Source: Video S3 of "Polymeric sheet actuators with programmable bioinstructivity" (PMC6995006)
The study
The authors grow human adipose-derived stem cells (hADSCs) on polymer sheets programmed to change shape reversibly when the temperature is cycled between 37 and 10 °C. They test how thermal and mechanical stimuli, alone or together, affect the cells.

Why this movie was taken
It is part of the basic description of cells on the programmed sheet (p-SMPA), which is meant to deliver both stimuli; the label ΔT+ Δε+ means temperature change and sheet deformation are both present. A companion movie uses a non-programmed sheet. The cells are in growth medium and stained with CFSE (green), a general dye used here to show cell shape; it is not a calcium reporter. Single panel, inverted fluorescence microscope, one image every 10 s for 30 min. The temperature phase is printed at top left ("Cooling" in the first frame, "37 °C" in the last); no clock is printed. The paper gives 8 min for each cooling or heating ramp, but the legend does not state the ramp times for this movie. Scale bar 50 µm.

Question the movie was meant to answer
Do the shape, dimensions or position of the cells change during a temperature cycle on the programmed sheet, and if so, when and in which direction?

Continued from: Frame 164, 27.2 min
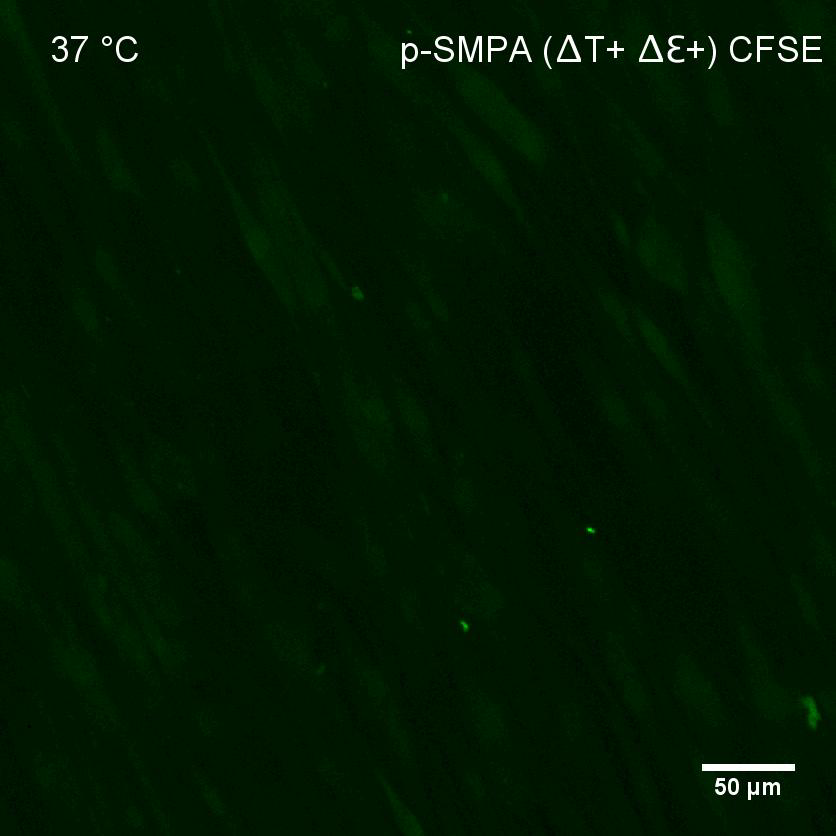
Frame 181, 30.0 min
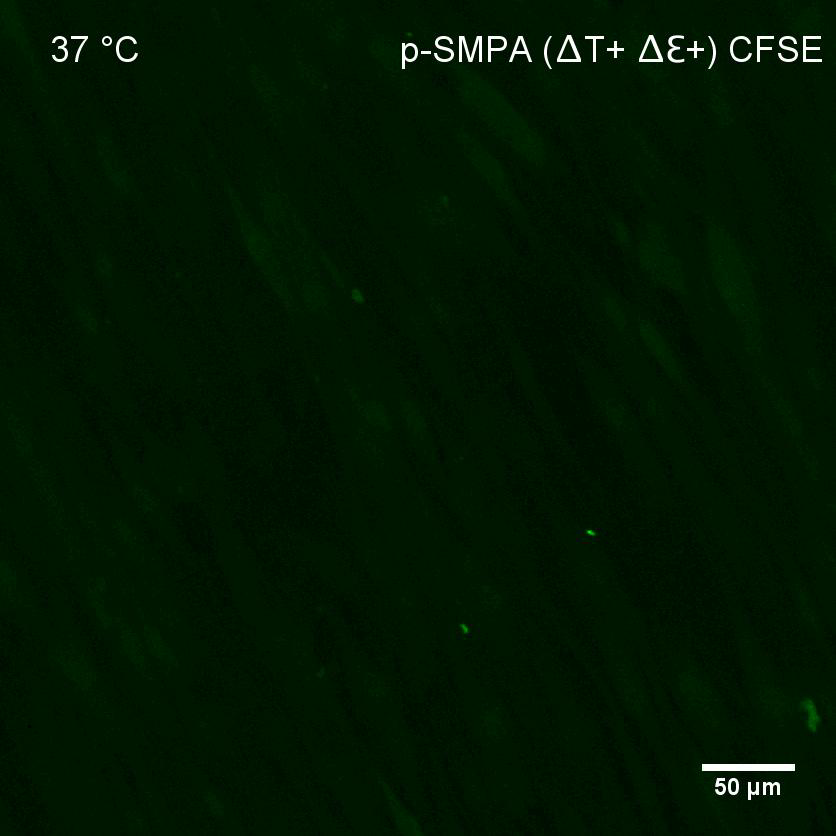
The sheet is at rest at 37 °C, and the cells rest with it. Over almost 3 min the recognisable spindles and the bright specks shift by only about 1–2 µm, so residual drift would explain it. The cells keep their axis and neighbours and show no measurable shortening; further dimming, probably bleaching with some defocus, hides fine processes and weak edges.

Across the cycle, the attached cells mainly changed position. They were towed one way during cooling, crept at 10 °C, then swept back with warming. Spacings opened by about 8% across the cells and closed by about 3% along them, and both returned to within about 1% of the start. Cells on the non-programmed sheet are also carried, by about 25 µm each way, but their spacings change by less than 2%. The directional strain is therefore what programming adds, and it reaches the cells passively; tilt could still contribute.

Minutes after rewarming, resumed actomyosin activity produces no visible shape response. Slower signalling or remodelling remains possible, since CFSE reports neither.

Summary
Adherent hADSCs form an aligned layer whose adhesions make it a passenger on the polymer sheet. From about 0.7 min of cooling, the sheet tows all the cells together. The movement slows as the setting reaches 10 °C (8.0 min) and nearly stops by 18.3 min. By 14.5 min, cells have travelled about 65–80 µm on one side of the field and 95–110 µm on the other. The layer turns by about 3°, and the spindles by a few degrees more. Landmarks separate by about 8% across the spindles and close by about 3% along them; on the main stretch axis, about 70° from the spindles, the stretch is about 10%.

Warming sweeps the layer back by 80–130 µm between about 18.7 and 19.5 min, starting shortly before the heating label appears at 19.0 min. Spacings in both directions have nearly recovered by 19.5 min. Movement then decays, with little but drift left from about 24 min. The layer ends about 50 µm from its start. Neighbours and tapered outlines persist while visible; dimming, probably bleaching and defocus, hides later detail.

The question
The movie answers this largely. Position clearly changes: cells move one way during cooling (0.0, 4.2 and 14.5 min), then back to their starting level and sideways (19.5 min), and slightly past it (23.3 min). A loose speck stays within about 16 µm whenever it is visible, so stage drift explains little of this.

Layer dimensions change by several percent and nearly recover (0.0, 14.5 and 19.5 min). The companion movies help to separate causes. Cells on the non-programmed sheet are carried about 25 µm each way but strained by less than 2%. A bare programmed sheet lengthens by about 20% and narrows by about 9%, and recovers within two to three minutes of heating. Transport is therefore partly general, whereas the directional strain belongs to the programmed sheet; tilt, height or focus may still affect its size. Individual cell ends are too soft to measure changes this small. No rounding, retraction or detachment is seen, but the 30.0 min frame is too dim to exclude subtle late changes.

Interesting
1. Cells widen their spacing across their shared axis and close it along that axis. Lying across the main stretch might limit strain along stress fibres: fibroblasts under slow cyclic stretch turn toward the direction of zero strain (PMC3241701). The direction is well supported; the adaptive meaning is a guess, since crowding also aligns cells. Test: seed sparse cells on sheets programmed in different directions and track actin over many cycles.

2. Strain builds over minutes but is released in under one. In endothelial cells under cyclic stretch, MAP kinase activation rises with strain rate (PMC2930005), so heating could be the stronger mechanical signal. The asymmetry is clear; sensing is speculative. In the companion calcium movies the Fluo-4 signal instead rises during cooling, on the non-programmed sheet too, so cold itself probably acts: in mouse mesenchymal stem cells cooling raises calcium through TRPM8 (PMC10716030). Temperature effects on the dye are not excluded. Test: vary ramp speed with TRPM8 or Piezo1 blocked, using a ratiometric calcium probe on both sheets.

3. Spindles keep their shape through roughly ten minutes at 10 °C. Existing actin, intermediate filaments and adhesions probably hold it even if microtubules are lost. Shape persistence is moderately sure; the mechanism is untested. Test: image tubulin, vimentin and paxillin live, with longer cold holds and actin or vimentin disruption.

